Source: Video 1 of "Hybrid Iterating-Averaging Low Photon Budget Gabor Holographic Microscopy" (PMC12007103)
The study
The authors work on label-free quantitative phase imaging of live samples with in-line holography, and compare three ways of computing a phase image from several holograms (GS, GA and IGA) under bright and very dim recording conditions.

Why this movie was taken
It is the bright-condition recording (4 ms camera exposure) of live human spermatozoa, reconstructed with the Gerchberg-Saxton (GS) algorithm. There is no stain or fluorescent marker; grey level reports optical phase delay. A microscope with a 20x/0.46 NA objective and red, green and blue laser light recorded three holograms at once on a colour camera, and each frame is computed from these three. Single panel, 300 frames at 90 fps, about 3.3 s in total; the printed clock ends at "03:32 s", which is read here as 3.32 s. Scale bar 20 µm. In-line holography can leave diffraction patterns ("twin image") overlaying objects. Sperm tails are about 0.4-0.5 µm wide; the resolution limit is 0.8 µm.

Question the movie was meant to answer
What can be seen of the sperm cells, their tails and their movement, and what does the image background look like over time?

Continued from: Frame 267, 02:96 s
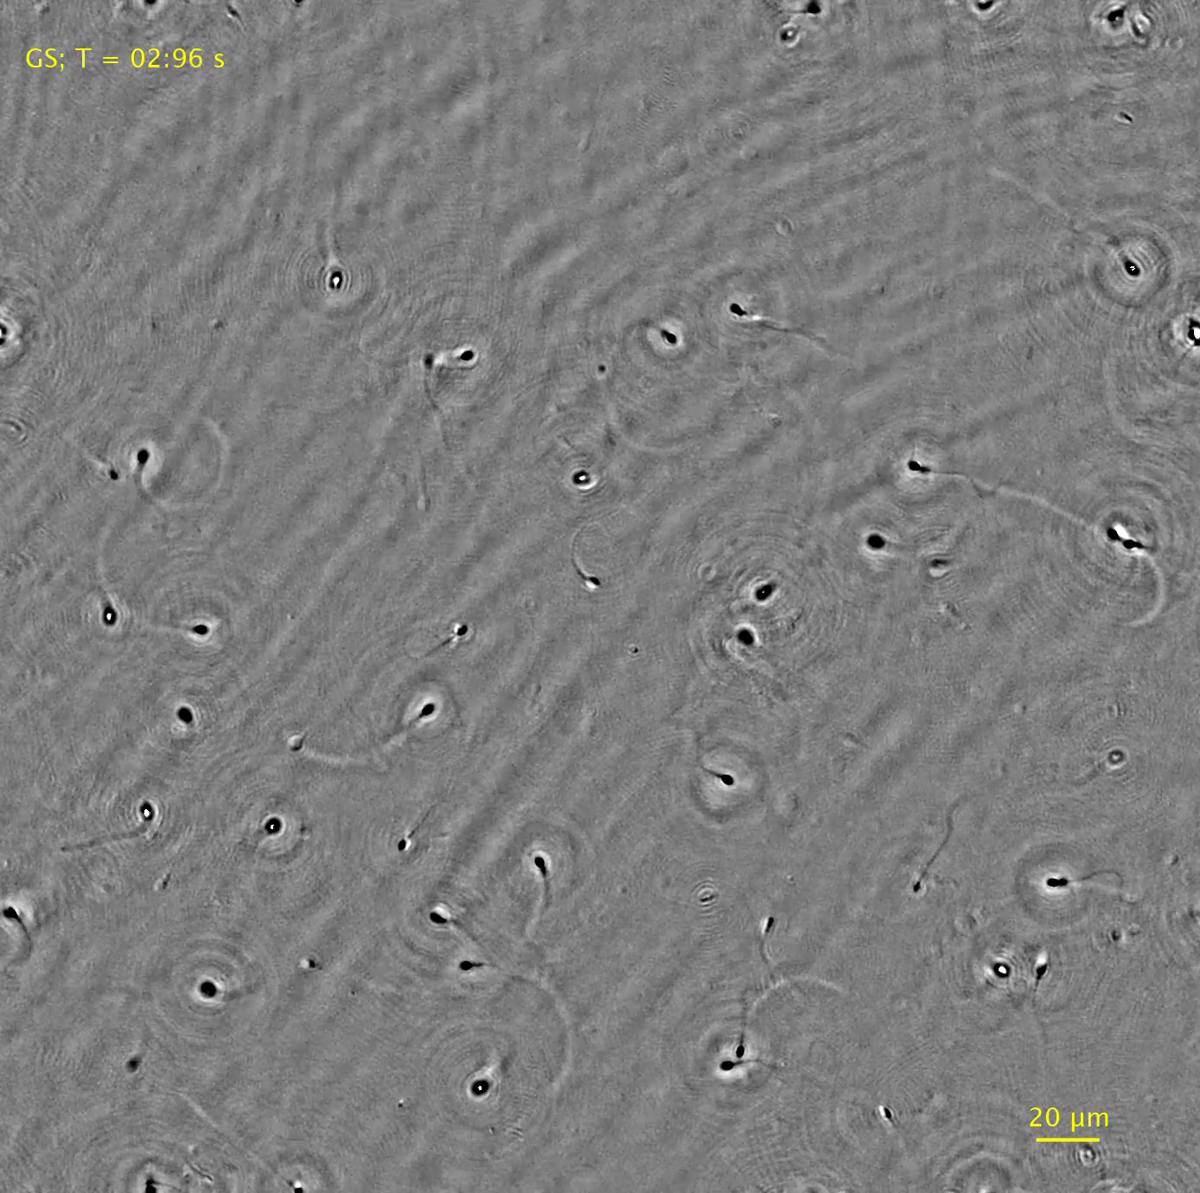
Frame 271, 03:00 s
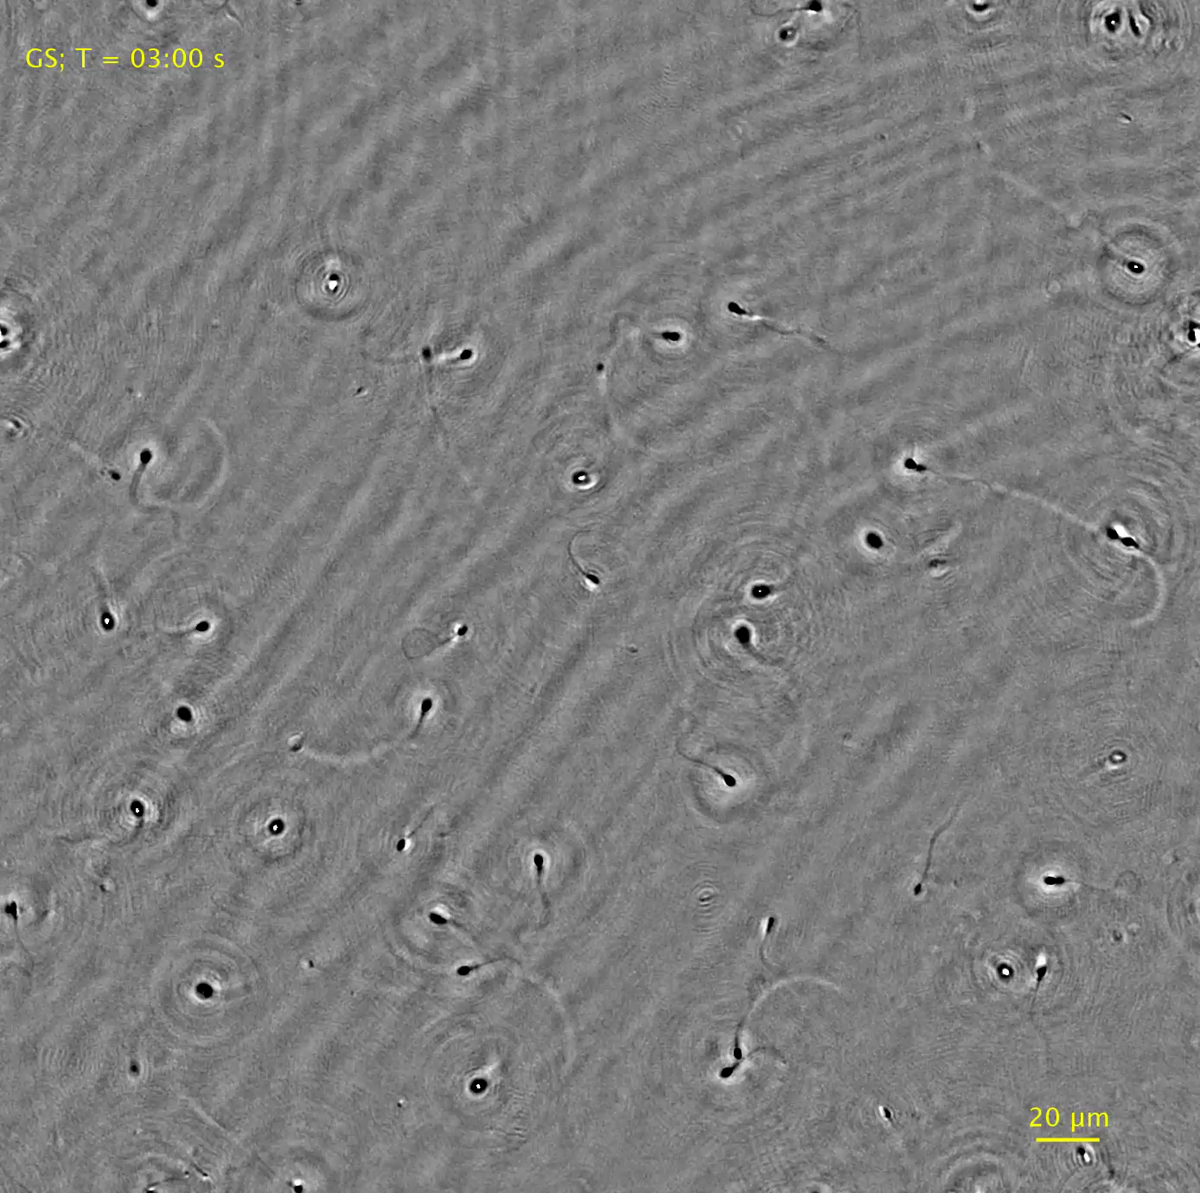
The sperm pass through roughly another half beat, so dynein-driven bending again shows more as head yaw than as travel. The central clockwise circler swings its head axis from tilted down-right to nearly horizontal while advancing under 2 µm, and its curved flagellum trails behind. This swing is counterclockwise, against its path, so it is beat wobble laid over the slower turn. The leading cell of the close lower pair likewise swings from leftward to down-left, while the fixed lower-left cell rocks its head about 3 µm sideways.

The looped central cell curls its distal flagellum into a clearer loop with its head fixed, again suggesting a working motor in a tethered cell. A far-right swimmer changes its tail from arched to nearly straight with a curled tip. The slow hooked cell stays almost straight and advances under 1 µm, as if between strokes.

Bands vanish between 2.97 and 2.99 s, but the straight line below the paired heads reappears in its old place at 2.99 s without them. It is separate from the flagellum of the swimmer beside the fixed head, and its identity is uncertain.

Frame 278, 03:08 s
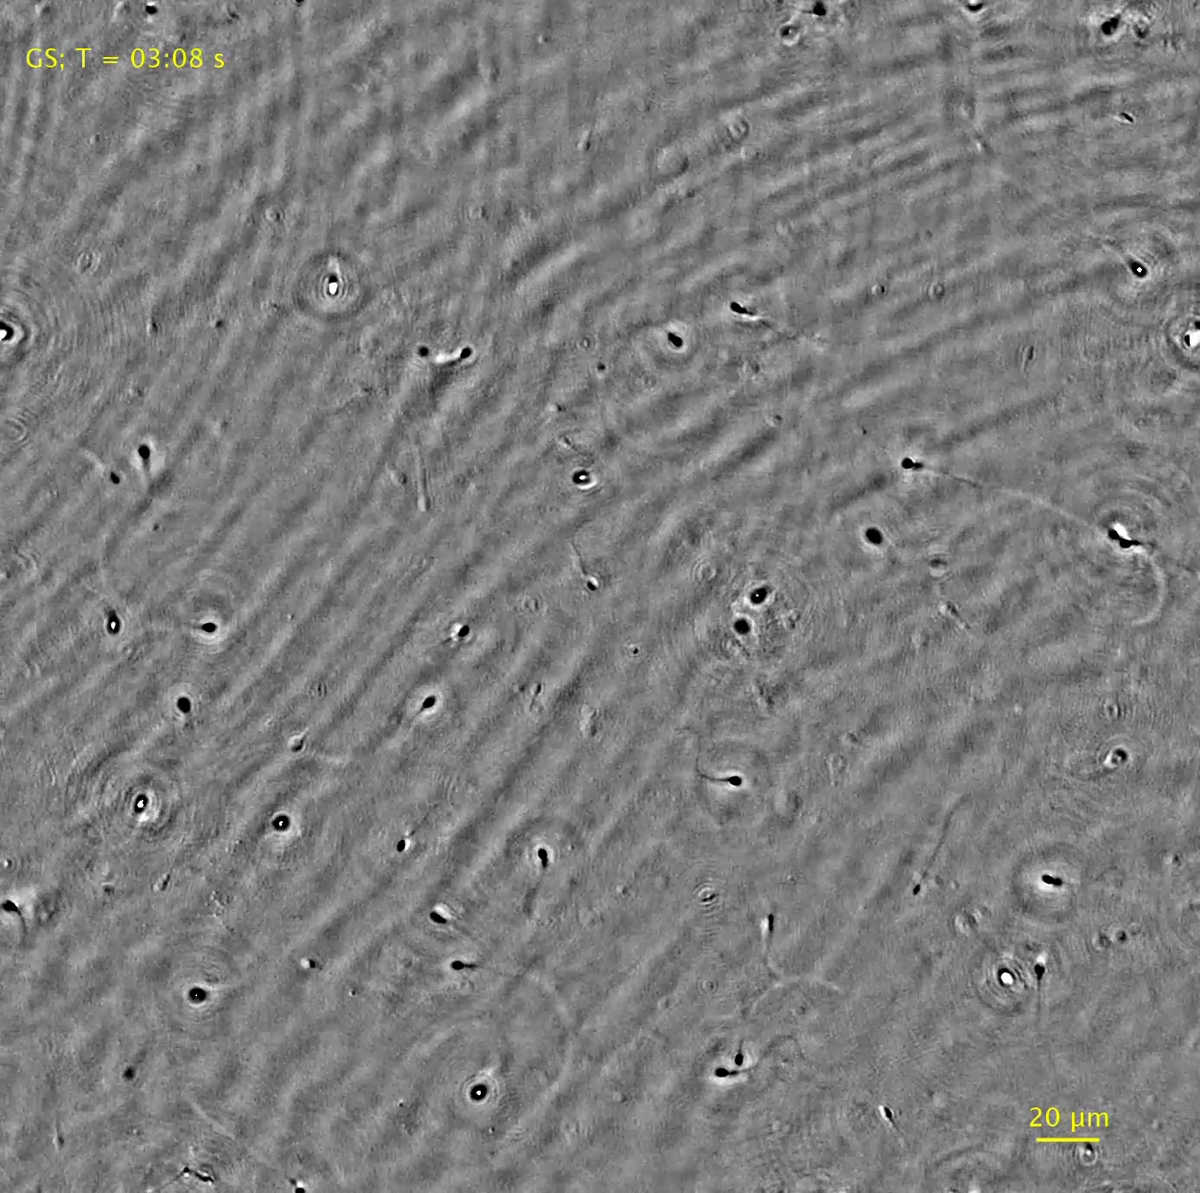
The sperm complete the other half of their beat, with dynein-driven bending again mostly rocking the heads. The central clockwise circler swings back from nearly horizontal to tilted down-right by about 3.04 s, advancing under 2 µm. That undoes the swing seen by 3.00 s, confirming that it was beat wobble. The fast cell right of centre steepens, then by 3.06-3.08 s its head lies nearly horizontal, with its flagellum sharply bent behind. It was last shallow at 2.96 s, so the cycle remains near 0.1 s (about 10 Hz). The axis is now flatter, as expected if its counterclockwise turn continues beneath the wobble.

The leading cell of the close lower pair yaws back toward leftward. Just above the fast cell, two heads approach from about 15 to 11 µm without visible contact.

With bands nearly absent from 3.01 to 3.06 s, two strands separate below the paired heads. One bends and trails from the swimmer's head, so it is that cell's flagellum. The other stays in place and at 3.06-3.08 s ends in a head-shaped spot, so it is probably a motionless sperm that background subtraction mostly cancels. Strong bands flare from 3.07 s.

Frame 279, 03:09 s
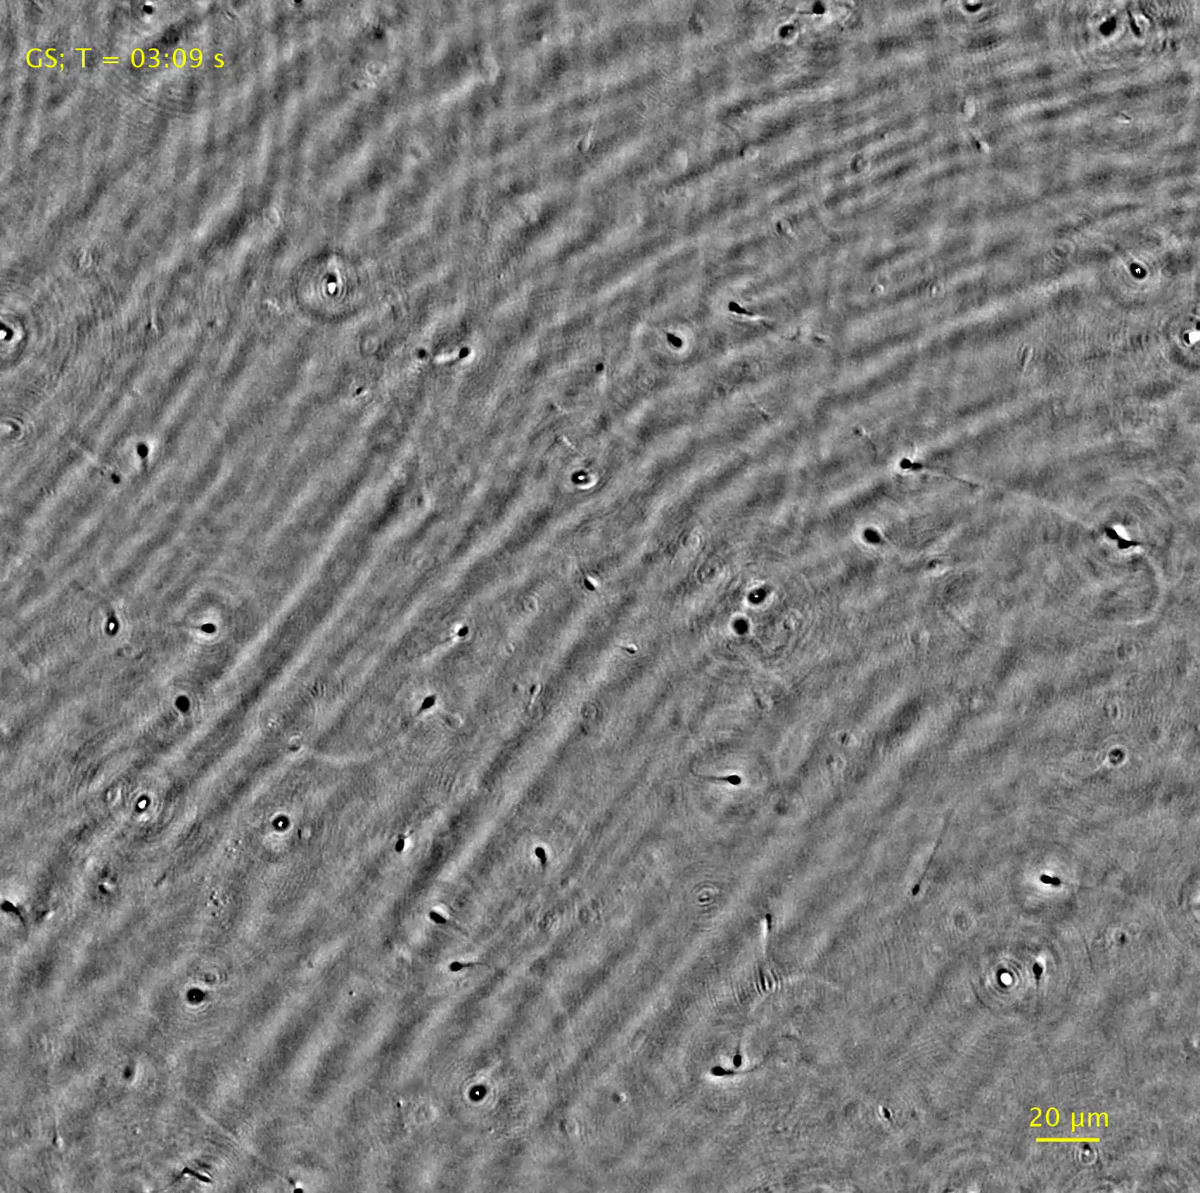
The sperm show no resolved swimming or change in waveform here, because 0.01 s is a single camera frame and only about a tenth of a 10 Hz beat. Even at 40 µm/s, a cell would advance just 0.4 µm. The fast cell right of centre keeps its nearly horizontal head with the flagellum bent behind it, so it is probably still near the turning point of its yaw. Many heads, including ones that have stayed fixed, shift by roughly 0.3 µm in the same direction. That small common step is more likely sample or image jitter than dynein-driven thrust, and it sets a floor for judging movement between neighbouring frames.

Background bands, strong since 3.07 s, peak across the field in this frame, and several tails fade into them. The heads keep their positions and shapes, so the flagella are probably masked rather than having moved or stopped. The motionless strand below the paired heads loses its contrast too, as expected if a small image jump alters how well it is subtracted.

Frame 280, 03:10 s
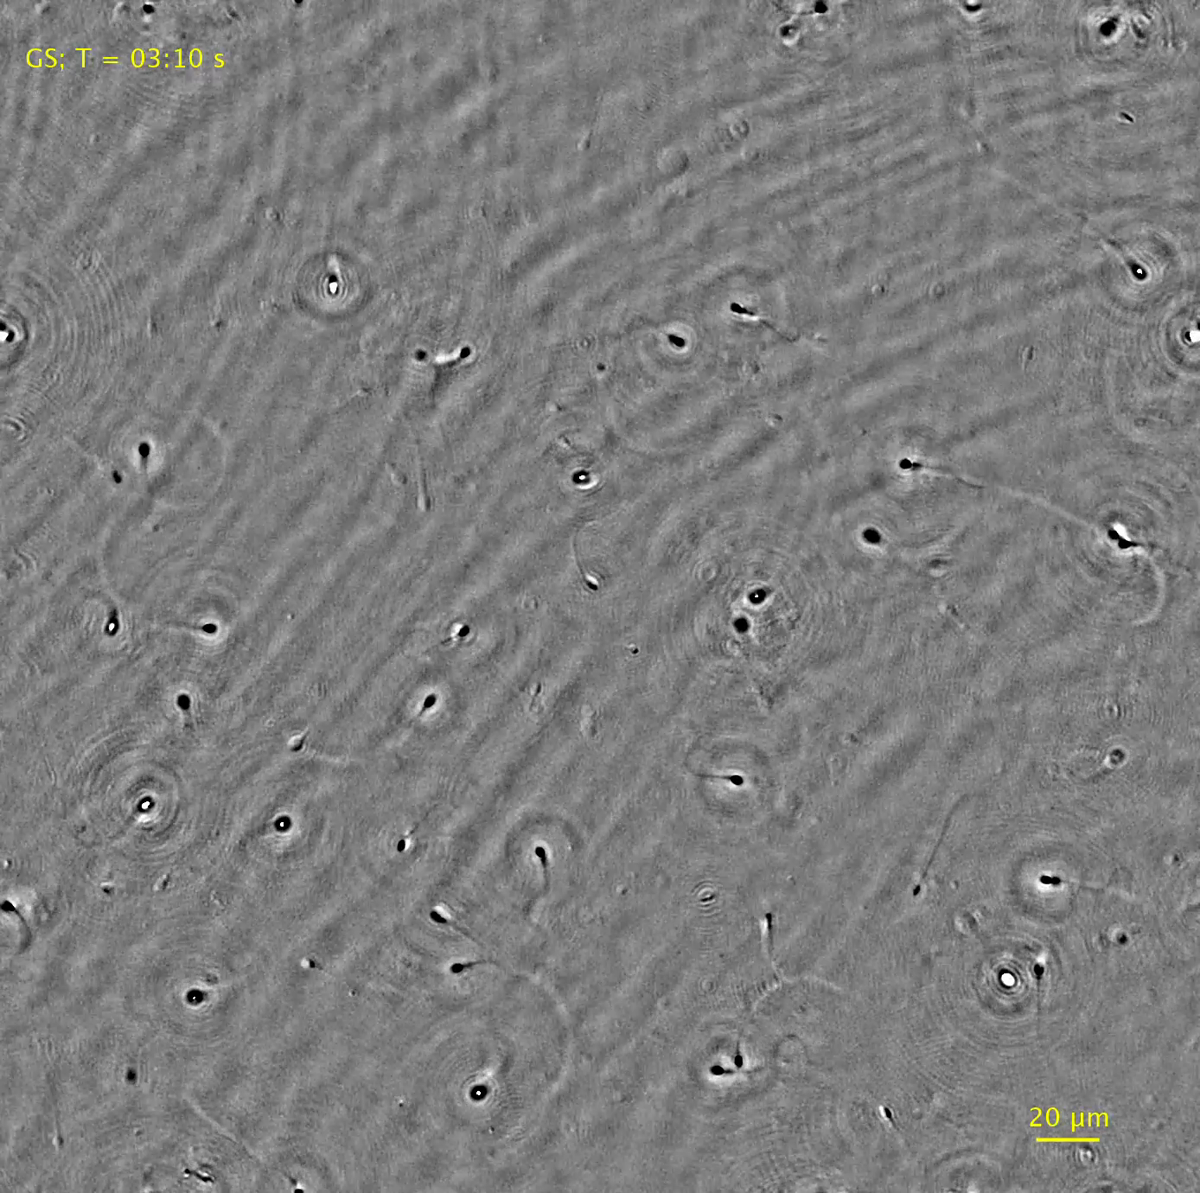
The sperm's waveforms are again almost unchanged, as expected when one camera frame covers only about a tenth of a 10 Hz beat. The fast cell right of centre still has a nearly horizontal head with its flagellum bent behind it, so it has probably not yet begun its next yaw swing. Many heads, including fixed ones, shift back by about 0.3 µm, undoing the previous frame's step, so the pair of steps is jitter rather than thrust.

The bands weaken sharply and the flagella return in the same places, which supports masking over any stop in beating. The small sperm left of the stacked central pair shows a gently curved tail. At the lower right, one nearly straight flagellum can now be followed for roughly 34 µm instead of 25 µm; that is recovered visibility, since no tail grows in 0.01 s. The straight strand below the paired heads is also back with its head-shaped end, unmoved, which fits a motionless sperm. The long pale arc beyond the lower-central swimmers also reappears, but it probably remains a path ghost rather than a flagellum.

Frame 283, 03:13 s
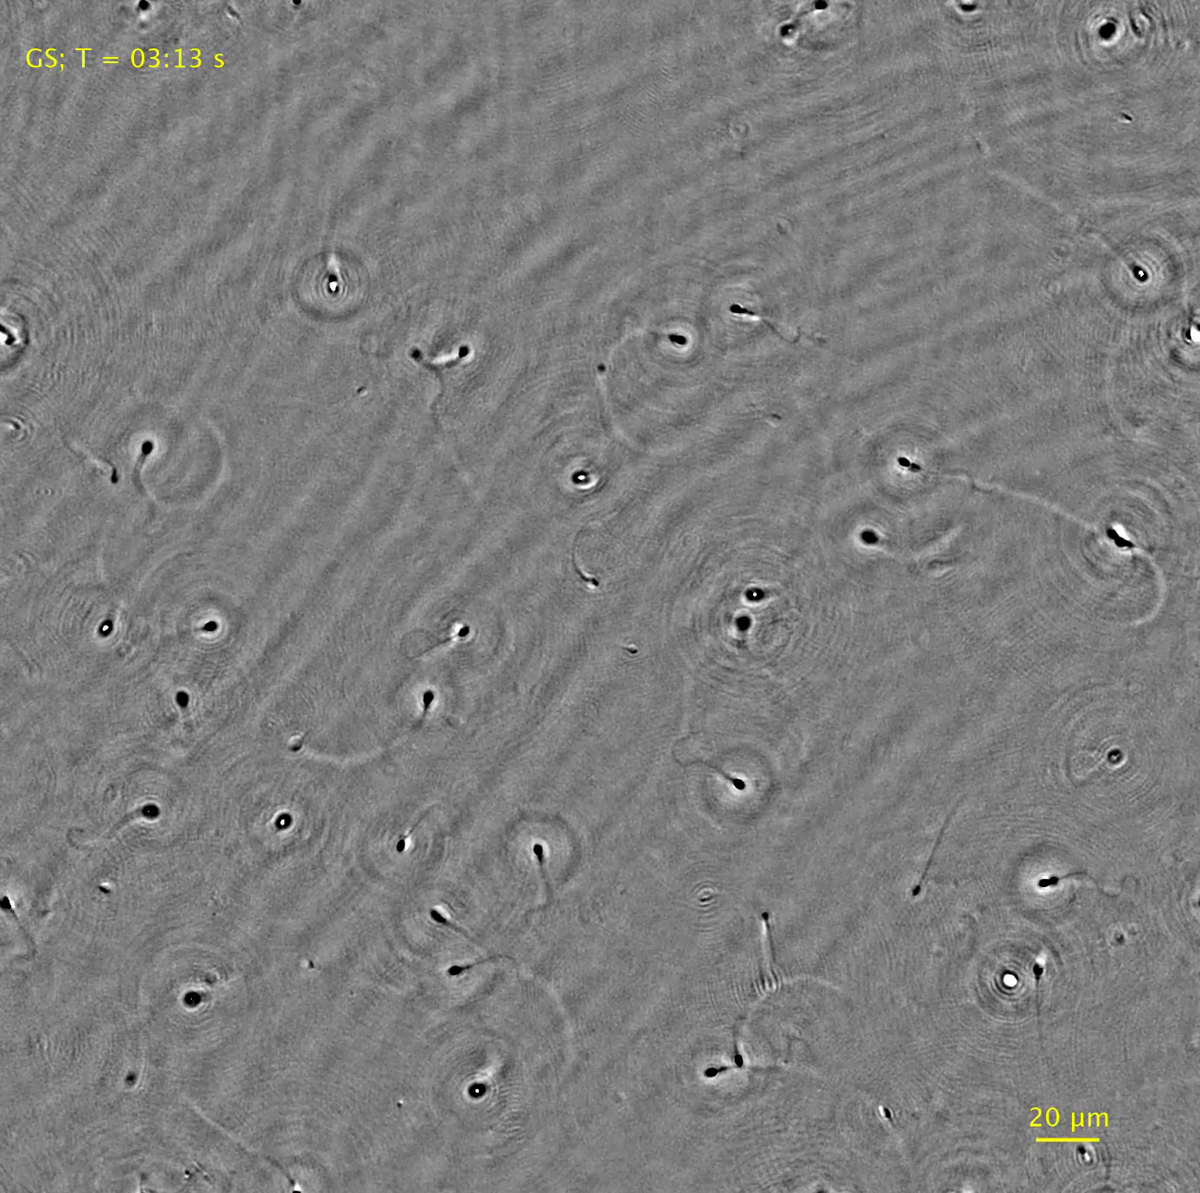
The sperm move into their next half beat, with dynein-driven bending again rocking heads more than advancing cells. The fast cell right of centre swings its head progressively from nearly horizontal to down-right, moving only about 1 µm, while its flagellum curls farther out. This fits a roughly 10 Hz beat, since the head was last flattest at 3.06-3.10 s. The central circler yaws the opposite way, from tilted to nearly horizontal, so a shared rotation cannot explain both.

The fixed lower-left sperm's ringed, bright-cored head turns dark and oblong within 0.03 s as it rocks about 2-3 µm and its tail becomes clear. It has hardly travelled since the start, so it probably rolls or tilts about an attachment as it beats. The looped central cell bends its flagellum more tightly with its head fixed, consistent with tethering.

The straight strand below the paired heads is strong at 3.12 s and gone at 3.13 s, always in one place. The banding's small spots likewise recur at fixed sites, so both are probably motionless objects that background subtraction cancels in steady frames.

